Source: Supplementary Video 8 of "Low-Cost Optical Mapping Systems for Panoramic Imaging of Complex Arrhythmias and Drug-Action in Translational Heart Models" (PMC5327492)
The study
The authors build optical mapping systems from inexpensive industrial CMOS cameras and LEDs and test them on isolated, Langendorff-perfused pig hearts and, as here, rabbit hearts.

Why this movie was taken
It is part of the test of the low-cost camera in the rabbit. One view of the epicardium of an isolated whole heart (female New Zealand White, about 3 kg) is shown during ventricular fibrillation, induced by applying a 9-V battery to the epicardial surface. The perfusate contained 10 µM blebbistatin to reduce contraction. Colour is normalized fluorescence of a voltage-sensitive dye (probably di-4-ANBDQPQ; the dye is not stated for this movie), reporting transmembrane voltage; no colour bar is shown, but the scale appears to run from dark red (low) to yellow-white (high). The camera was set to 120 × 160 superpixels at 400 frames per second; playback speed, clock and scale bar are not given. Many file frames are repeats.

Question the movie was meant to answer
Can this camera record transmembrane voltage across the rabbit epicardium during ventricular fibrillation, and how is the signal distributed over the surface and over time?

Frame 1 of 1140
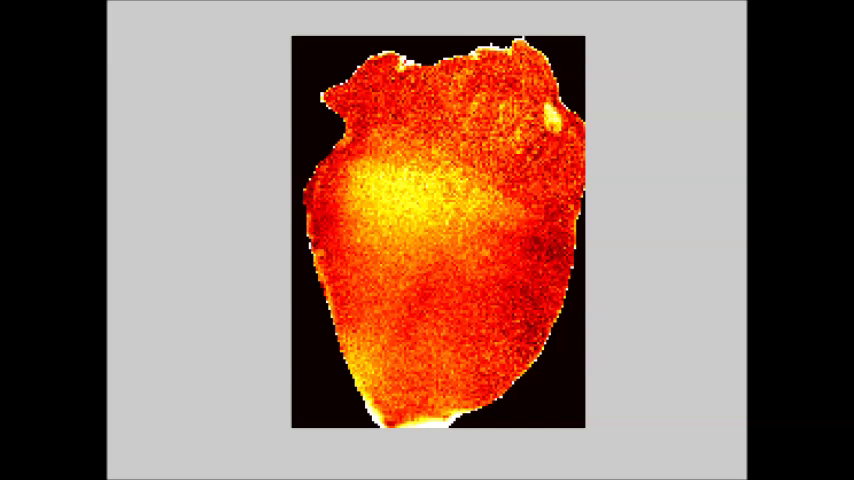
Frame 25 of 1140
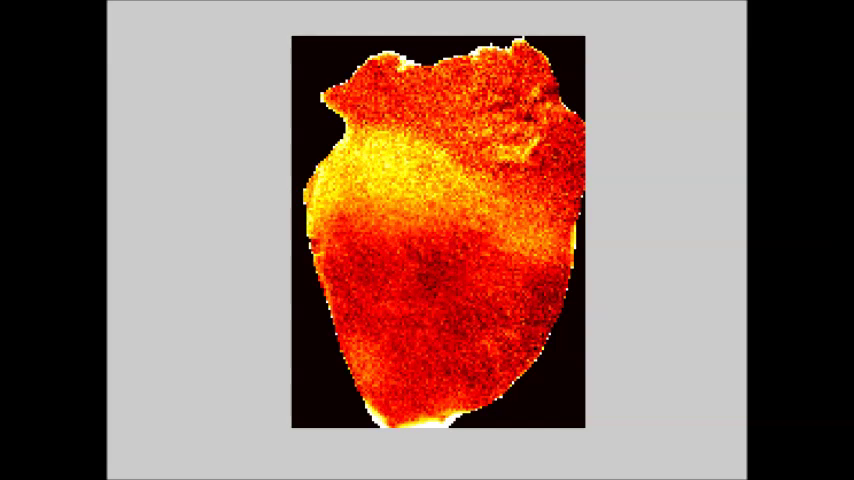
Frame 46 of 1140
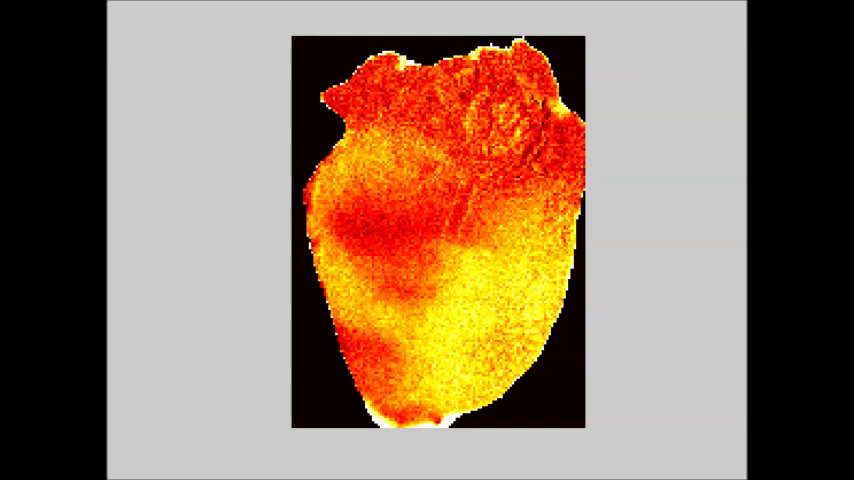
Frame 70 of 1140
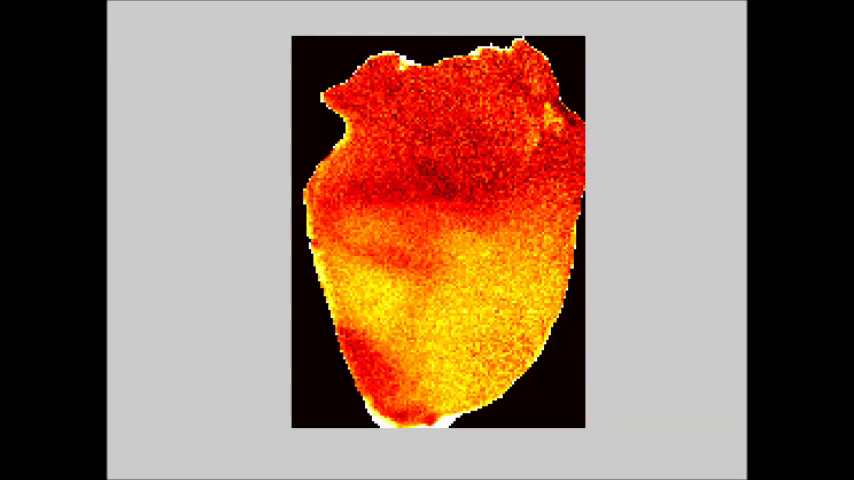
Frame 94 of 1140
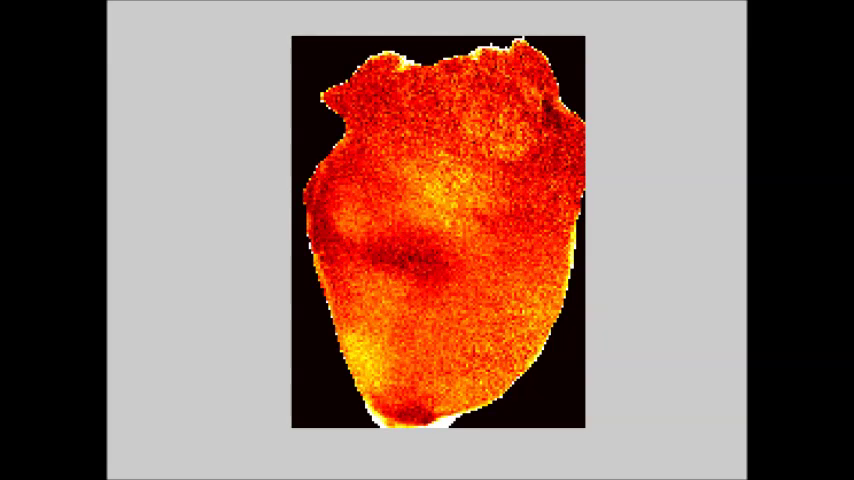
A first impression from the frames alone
Short-lived figure-of-eight surface pattern whose far turn breaks before its near turn. In frames 25-46 and 223-244 a basal wave sends arms down both side walls around a low mid-ventricular island. The arms meet in the lower ventricle, and the merged front creeps back to the base (163-195, 260-277). After about 285 the far arm does not form: the far mid-ventricle falls to very low signal (298-316) without being invaded by the basal band. The near turn fades by about 440. The unequal loss of two opposite turns, followed by a base-apex pattern, is a specific transition worth testing. The return path is faint, and deep or unseen muscle may take part.

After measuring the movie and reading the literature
Paired heart re-entry loses its right loop first
In one fibrillating rabbit heart, two mirror-image circulating waves shared a slow path; the right-hand loop closed twice and then failed, the left-hand loop closed once more before it too broke up, and waves sweeping up from the lower ventricle followed.

What cannot be settled comes first. This is one event in one heart seen from one side. Electrodes or the unseen surface would be needed to show that the loops are a real circuit, and no phase-defect analysis was run. The order of events on the surface is seen; the cause is not.

In the first 450 or so frames the rabbit ventricle carries two opposite rotations. A wave at the base passes down both sides of a dark mid-ventricular island, excites the lower ventricle and returns upward between two turning points. Six of six phase settings show cores of both signs and lose the right one first. Because filtered noise also gives long-lived singularities, I relied on unfiltered upstroke times. The left loop closes three counterclockwise turns and the right loop two clockwise ones, about 95 frames each. One turn on each side is in order at 12 of 12 sites; the others have small reversals, and one right-hand site is clearly out of order. The paced rabbit movie has no singularities with the same code and gives the clock, so the rhythm is ~8.4 Hz.

The return path is slow, 40-55 ms over roughly 1 cm, with weak upstrokes and a step on the third beat. The basal-left corner also jumps by ~28 frames on two turns. Both could mean block with excitation from deeper muscle, so I give a true circuit only 0.45.

The next basal wave is strong on the left but gives no detectable upstroke at eight of eight right and lower sites. The upper right wall waits 142 frames instead of 96, falls to its lowest level, and is then excited from below with its sharpest upstroke. The lower sites are merely late, so this is a delay of about half a cycle plus a change of direction, not a whole lost beat. The left loop closes once more at 319-321, then its fourth turn stops at 357. Phase maps give it longer, to 453-495, but its core jumps near 269-285. Both beats mapped afterwards start as concentric patterns low in the ventricle.

One correction: the far bright 'basal band' in frames 298-316 is probably atrial. The top of the heart flashes at 115, 295, 483 and 663, and the band's edge stays near the groove in Fig 9a. The paced signal falls only gradually there, and the two movies' alignment was not measured.

The paper reports none of this. Double-loop re-entry with a slow isthmus is classical (PMC5874259), and lasting opposite pairs occur in six of six pig VF views here. What is left as new is a single example of unequal loop loss.

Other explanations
1. Line of block between out-of-phase base and lower ventricle, the base excited from depth or the unseen side, so the singularities are ends of a phase defect (0.35). For: steep phase step, low upstrokes, beat-3 and basal-left jumps. Against: ordered upward timing on 3 of 3 beats and upstrokes of 16-22 units at rows 130-150 in beat 2. The deciding phase-defect and electrode tests were not run.
2. Focal or breakthrough activity, e.g. Purkinje, drives the lower ventricle (0.3 before frame 285; about 0.6 after 310, concentric in 2 of 2 mapped beats). Can coexist with the main reading.
3. Light scattered from the atria imitates the basal wave (0.1 for the whole pattern). It probably explains much of the far band at 298-316, not the left-basal upstrokes at 175 and 275, which do not coincide with the top-of-heart flashes at 115 and 295.
4. Filter, noise or display artefact (0.03). Narrow-band smooth noise gives long-lived singularities in 8 of 8 runs (108-130 tracks, 23-34 of at least one cycle; spatial smoothness not matched to the heart), so lifetime proves nothing; unfiltered order and the empty paced control argue against it.

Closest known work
NEAREST: PMC5874259 (opened), review of double-loop ventricular tachycardia: shared slow isthmus, two outer arms that coalesce, block by source-sink mismatch. Same layout; differs by infarct substrate and stable circuits. Left as new: one example, in an uninfarcted rabbit heart in VF, of one loop lost before the other.
PMC12672457 (opened), simulated figure-of-eight: under feedback pacing pairs end by mutual collision or drift of one or both spirals to a boundary; without pacing, in crowded patterns one spiral PAIR can end spontaneously. Differs: simulation, and not one loop of a freely running pair.
PMC7264405 (opened), rabbit VF with blebbistatin: 9 +/- 2 Hz, 6 +/- 3 singularities. Our 8.4 Hz fits.
PMC13327769 (opened), panoramic rabbit mapping of VT and VF; no unequal loop loss in the passages read.
PMC13686894 (opened), open and closed wave topology in atrial simulations.
PMC8494009 and PMC13705599 (not opened; abstracts): phase defects and false singularities, basis of rival 1.

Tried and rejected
Singularity lifetime as proof: rejected; filtered noise gives maximum lifetimes of 360-576 frames. Far bright band at 298-316 as the blocked ventricular wave: rejected as probably atrial. 'Left outlasts right by 1.5 cycles' as a general statement: narrowed, since upstrokes show only one more closure. 'A missed beat' on the right: narrowed to a ~1.5-cycle delay. Repeated or spliced frames: none in the kept sequence. First paced control ran out of memory, rerun. Repeat of a long-lived pair later in the clip: not found. Not run: phase-defect analysis, smoothness-matched surrogate, measured registration of Videos 7 and 8, unequal-loss scoring in pig VF. Searches gave no experimental match, in open-access titles and abstracts only.

